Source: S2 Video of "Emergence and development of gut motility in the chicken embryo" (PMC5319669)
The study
The authors dissect the lower digestive tract from chicken embryos between embryonic days 5 and 9 (E5 to E9), remove the mesentery, film the isolated guts by time-lapse and describe any movement of the gut wall in the different regions (jejunum, ileum, caeca, hindgut). They also test the roles of neurons and calcium, and follow guts in organ culture.

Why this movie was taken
It is the E5 example in a series with one movie per stage. The gut is untreated and unstained, seen in greyscale through a stereomicroscope; there is no fluorescent marker. According to the methods, E5 guts were pinned in a Sylgard-coated chamber under a constant flow of carbogen-bubbled DMEM medium at 37.5 °C. There is a single panel with the gut lying horizontally; regions and head-to-tail direction are not labelled in the frames. Frames are 4 s apart and the printed clock runs from 00:00 to 27:16 min:sec. Scale bar 200 µm.

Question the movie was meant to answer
Does the gut wall move at E5, and if so where, with what timing, and does the movement travel along the gut?

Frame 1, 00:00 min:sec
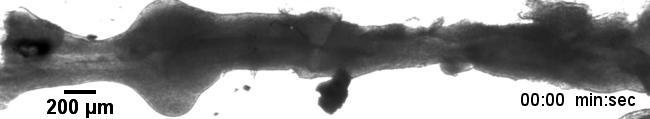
This isolated E5 gut is a tube of endodermal epithelium wrapped in mesenchyme, in which the circular smooth muscle is only beginning to differentiate. Thickness and scattering make the contrast: a denser axial band, probably the epithelium and narrow lumen, runs inside a paler wall. The paired bulges are most likely the caecal buds. In the E6 and E7 guts of the same series the blunt ends of the caeca point along the ileum toward a dark mass attached to the midgut, probably the umbilical remnant. By that match, the narrow pale segment here is hindgut, the thick segment between buds and dark tag is ileum, and the tube beyond the tag is jejunum. The ragged outer tissue is probably leftover mesentery.

In mature gut, circular muscle shortens when calcium enters, narrowing the tube, and coupling between cells lets the contraction travel. In other chick guts, smooth-muscle actin appears first beside the umbilicus, from about E4.5, and is still missing in the caecum at E5.5, while vagal neural crest reaches the intestine-colon junction only by E5.5 (PMC12680748). Any early movement would therefore probably be myogenic, and the umbilical region is the likeliest place for it.

No sharp constriction ring is present now. The hindgut tapers smoothly into the buds, which fits regional anatomy, but one frame cannot exclude slow contraction or tone.

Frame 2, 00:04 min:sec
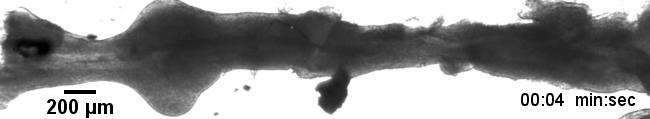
The ileal wall and the umbilical remnant have begun to move. The remnant shifts about 3 µm toward the caeca, and both margins of the ileum move 2 to 3 µm toward the side opposite the remnant, so the segment is displaced without narrowing. Debris lying beside the ileum stays put, so this is movement of the tissue and not drift of the whole field. The jejunum and hindgut hardly move.

A shift this small over 4 s could be passive bending in the flowing bath. It could also be the start of an active movement, because embryonic smooth muscle generally shortens over seconds to tens of seconds. Shortening of a complete muscle ring should bring the two margins together, and this does not; shortening on one side of the wall, or a pull from the remnant, could displace the tube in this way.

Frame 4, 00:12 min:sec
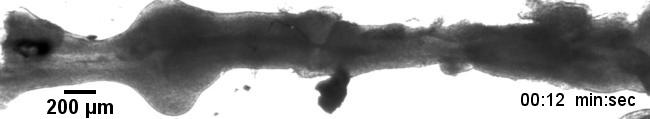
The gut wall is now clearly moving: since 00:04 the ileum has swung a further 4 to 6 µm toward the side opposite the umbilical remnant, and the caecal bud at its end has moved the same way. The jejunum just beyond the remnant moves slightly in the opposite direction, and the remnant itself is pulled toward the caeca. The pinned tube is therefore bending around the umbilical region. A push from the bath flow would be expected to carry neighbouring segments the same way, so a local active shortening near the umbilicus is the more likely cause, probably in the first muscle to form there.

Both ileal margins move together, so no clear ring of constriction forms. The bend involves ileum and bud within one or two frames, so no narrowing can be followed along the tube. The brief paling at 00:08 affects the whole field and reverses by 00:12; it is an illumination flicker and not wall thinning.

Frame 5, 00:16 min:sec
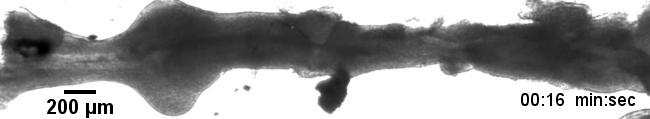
The ileum stays deflected at 00:16, close to its position at 00:12, and the umbilical remnant is still drawn toward the caeca. The shortening that bent the tube has therefore stopped growing but has hardly relaxed, with less than 1 µm of return. The hindgut keeps its position, so the movement remains confined to ileum, caecal buds and the tube around the remnant.

The movement took about 8 s to build, which is within the range for slow embryonic smooth muscle. Calibre is preserved in the ileum, so if muscle is the cause it is probably acting on one side of the wall or at the attachment of the remnant, and not as a closed ring.

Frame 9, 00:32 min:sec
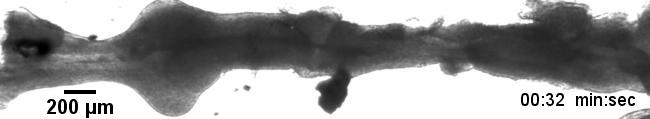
The ileum relaxes slowly: between 00:16 and 00:32 both margins move back about 3 µm together, more than half of the way to their starting position, and the umbilical remnant returns about 2 µm. The return takes much longer than the swing that preceded it. A rapid rise and slow recovery are typical of a contraction in soft tissue, in which active shortening ends and the elastic wall is slow to pull itself straight.

The ileal diameter does not change during the return, and neither do the buds or hindgut. So far there has been a single local movement, with no sign that it travelled along the gut and no evidence yet of a rhythm.

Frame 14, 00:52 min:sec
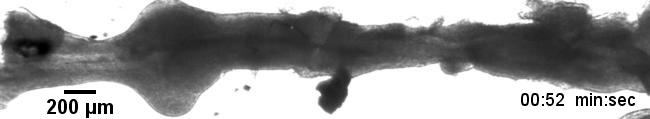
The ileum has returned almost completely to its resting position by 00:52, with less than 1 µm of further movement since 00:32, and the umbilical remnant has nearly followed it. The jejunum beyond the remnant settles by about 2 µm. The recovery after the first movement therefore lasts roughly 40 s, and the wall is now mechanically quiet.

The faint shading changes inside the jejunum have no matching change in calibre, so they are not evidence of muscle activity. Whether the quiet reflects a refractory period between contractions, or whether the first movement was an isolated event, cannot be decided from one cycle.

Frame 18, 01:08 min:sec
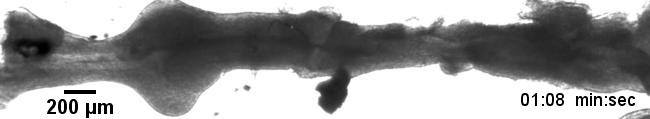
A second movement is starting at the umbilical remnant. From 00:56 to 01:04 the remnant shifts about 2 µm outward, stretching the wall between it and the ileum slightly, and by 01:08 this reverses and the ileum begins to move toward the opposite side. The remnant moves before the ileum does, so the umbilical region is the likely source and the ileum probably follows mechanically.

The hindgut and the far jejunum stay quiet, with no inward pull of their margins. The outward shift first could mean that tissue at the base of the remnant, or just on its jejunal side, shortens before the ileal side does, but the unlabelled wall does not show which cells act.

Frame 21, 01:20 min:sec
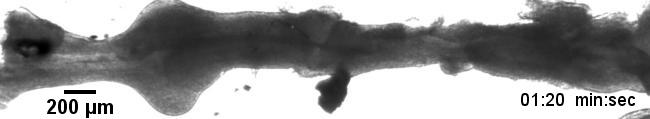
The ileum makes a second, larger swing: both margins move about 6 µm toward the side opposite the umbilical remnant, mostly between 01:08 and 01:16. The caecal bud moves the same way by about 4 µm, while debris beside the ileum holds still. This follows the first swing by about 64 s and repeats its direction, which makes recurring activity of the tissue more likely than chance settling in the bath.

The wall on the remnant's side shortens lengthwise by several micrometres between the remnant and a small spur on the ileum about 500 µm away, roughly 1%. One-sided shortening of this kind accompanies the bend, though bending alone would also bring these points together. Ileal diameter stays near 350 µm, and the jejunum beside the remnant narrows by at most a few micrometres. Ileum and bud move within about one frame of each other, faster than a slow contractile wave would be expected to cover that distance, so the bud is probably carried along by the bending tube.

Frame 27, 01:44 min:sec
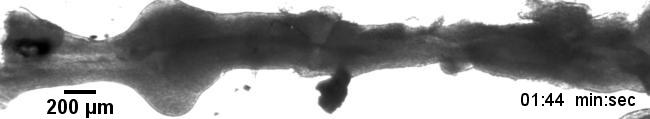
The ileum is relaxing again, and by 01:44 it has recovered about two thirds of the swing. Both margins return together, reaching the halfway point roughly 16 s after the peak, and the umbilical remnant moves back with them. The time course repeats the first cycle: shortening over about 8 s and recovery over tens of seconds.

This repeat strengthens a contraction-and-relaxation cycle over passive settling, because settling should not reverse. The diameter of ileum, buds and hindgut is unchanged, so the activity still shows as local bending and not as a travelling ring.

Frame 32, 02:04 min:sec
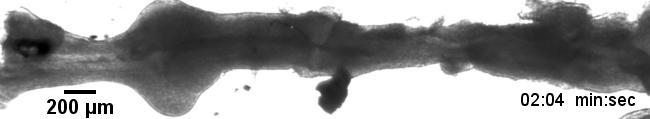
The ileum has returned to within 1 µm of its resting position by 02:04, completing the second cycle. In the last frame the umbilical remnant moves outward by about 1 µm, as it did just before the swing at 01:12, so a third movement may be about to begin there. The hindgut and far jejunum remain still.

Two cycles about 64 s apart suggest a slow rhythm of just under one per minute. Other work puts the refractory period of chick embryonic intestinal muscle at about 10 to 60 s (PMC9465477), so muscle that fires again soon after it recovers could set this pace without nerves. Neither calcium nor muscle is visible here, so that remains an inference.

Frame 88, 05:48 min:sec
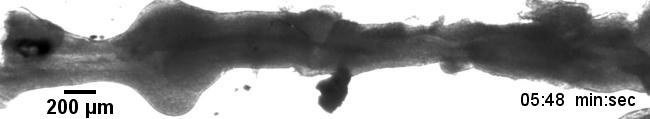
The umbilical region keeps up its rhythm: between 02:04 and 05:48 the ileum swings four more times, at about 02:16, 03:20, 04:20 and 05:24, each time by roughly 7 µm in the same direction. The intervals are 60 to 64 s. At 05:48 the wall is part-way through recovery from the last of these. So regular a beat points to an autonomous oscillator in the tissue, probably young smooth muscle near the umbilicus; a pulsing bath flow is unlikely, because the jejunum swings the opposite way and nearby debris stays still.

Ileal diameter stays near 350 µm throughout, and no narrowing can be followed along the tube. Beneath the rhythm, the resting position of ileum and jejunum has moved about 5 µm to one side since 02:04. This slow component does not recover between beats and is more likely settling of the pinned gut than added muscle tone.

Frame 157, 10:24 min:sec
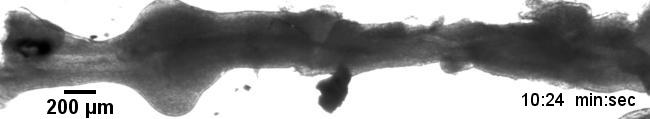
The local rhythm continues through 10:24, with four more swings of the ileum at about 06:32, 07:40, 08:52 and 10:00. Each is 6 to 6.5 µm, with the umbilical remnant moving first and the jejunum beside it swinging the opposite way. The intervals have lengthened to 68 to 72 s. The tissue fires a little less often, which could reflect slower recovery of the muscle or slow run-down of the isolated gut.

The hindgut follows each swing by only about 1 µm, probably passively, and the far jejunum hardly moves. Activity is therefore confined to the region around the umbilicus, where smooth-muscle actin is strongest in other chick intestines at about this age (PMC12680748).

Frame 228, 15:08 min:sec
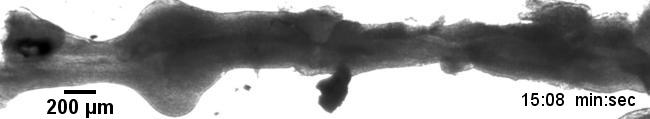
The ileum beats four more times by 15:08, at about 11:12, 12:24, 13:20 and 14:36, with swings of about 6 µm. The intervals vary more than before, from 56 to 76 s, so the oscillator is not strictly clock-like. Muscle that can fire spontaneously once its refractory period has passed would show this kind of scatter.

During the 14:36 event the jejunum beyond the umbilical remnant swings about 8 µm, roughly twice its usual amount, and afterwards rests nearer its original position. Both its margins move together, so the pinned tube has probably slipped or straightened as it was pulled. The notch farther along the jejunum keeps its shape, which fits regional anatomy or uneven dissection better than a held contraction. No narrowing travels along the gut.

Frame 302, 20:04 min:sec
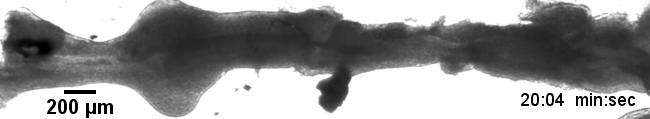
The rhythm persists through 20:04, with ileal swings at about 15:52, 17:08, 18:20 and 19:36. The intervals are now 72 to 76 s and the swings still about 6 µm. The muscle responsible remains excitable, so it recovers fully between beats.

Each cycle keeps the same form: the umbilical remnant moves first, the ileum bends within about 8 to 12 s, and the wall then straightens over 30 to 40 s. The jejunum beside the remnant narrows by only a few micrometres of nearly 300 µm during each beat, at the limit of what bending and lengthwise shift allow one to separate. A shallow or incomplete ring there is possible, but it does not advance measurably along the tube.

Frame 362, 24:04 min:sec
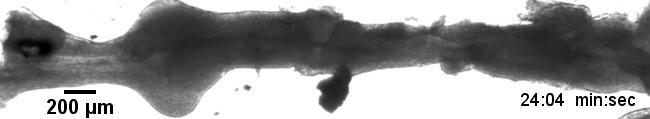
The ileum swings three more times by 24:04, at about 20:52, 22:16 and 23:32, by 5.5 to 7 µm. The intervals are 76 to 84 s, so the rhythm has slowed compared with the earlier cycles of about one per minute. The size of each movement has changed little, which suggests that the trigger comes less often while the shortening itself is largely preserved.

The hindgut and far jejunum still show no beat of their own. The hindgut has continued a slow sideways shift that carries its margins and inner bands together without changing its diameter of about 250 µm; this is settling of the tube and not tone. No narrowing travels along the gut.

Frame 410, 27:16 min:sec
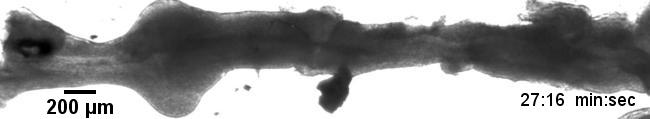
The gut is still rhythmically active at the end of the recording. The ileum swings at about 24:44 and 26:12, by 5 to 6 µm, after intervals of 72 and 88 s. In the final frames the umbilical remnant shifts outward by 1 to 1.5 µm, as it has before earlier swings, so another beat may be starting as the recording stops.

Over the whole recording there are 23 such events, slowing from every 64 s to about every 79 s. They remain centred on the umbilical region and never become a travelling ring that can be followed. Other authors describe chick motility at E5 as irregular and discontinuous contractions that come before propagating waves (PMC8874353). Muscle that has formed beside the umbilicus but not yet along the whole tube (PMC12680748) would explain a local beat that bends the gut without propagating. Smooth muscle of the umbilical vessel remnant is an alternative source.

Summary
This E5 gut, with hindgut, paired caecal buds, ileum, a dark tag that is probably the umbilical remnant, and jejunum, shows a slow local rhythm. Twenty-three times in 27 minutes, starting at 00:08, the remnant shifts a few micrometres and the ileum then swings 5 to 7 µm toward the opposite side over about 8 to 12 s. The caecal buds follow by about 4 µm, the jejunum beside the remnant moves 3 to 4 µm the other way, and everything recovers over 30 to 40 s. Debris lying beside the ileum does not share the movement. The interval lengthens from about 64 s in the first cycles to about 79 s in the last, with little loss of amplitude. Both ileal margins move together, so the pinned tube bends more than it narrows. The likeliest cause is contraction of young smooth muscle near the umbilicus, where smooth-muscle actin first appears in chick intestine (PMC12680748). Muscle and calcium are not visible, so this is an inference. Slow sideways shifts of about 5 to 12 µm, seen most clearly in the hindgut, leave calibre unchanged and are probably settling.

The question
Yes, the wall moves at E5, but by only a few micrometres. The movement is centred on the umbilical region, recurs every 56 to 88 s (mean 71 s), and spreads to ileum and buds within one or two frames, as a mechanical pull would. No travelling constriction can be followed: narrowing beside the remnant is at most a few micrometres of nearly 300 µm and does not advance measurably. In the E6 gut of the same series, slanting bands of movement do pass along the jejunum. Hindgut and far jejunum show no beat of their own. Slight propagation within the few hundred micrometres around the remnant cannot be excluded at 4 s per frame. One unlabelled gut cannot show whether the wall muscle or the attached umbilical tissue is the source.

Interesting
1. The remnant moves outward about 8 s before the ileum swings. It may mark the pacemaking site, or the remnant's own vascular smooth muscle may pull on the gut; confidence that it leads is good, but the cause is uncertain. Removing the remnant, or imaging calcium there, would separate these.

2. The wall on the remnant's side shortens lengthwise by about 5 µm over roughly 500 µm during each swing. An incomplete muscle layer, stronger on one side, could bend the tube instead of closing it, although bending itself also shortens the concave side. Smooth-muscle actin staining of the same gut in cross-section would test this.

3. The beat slows by about a fifth over the recording while its amplitude is nearly preserved. The trigger may be running down, or recovery after each event may be lengthening. Longer recordings with controlled temperature, followed by calcium removal, would show which, and would confirm that the movement is active.

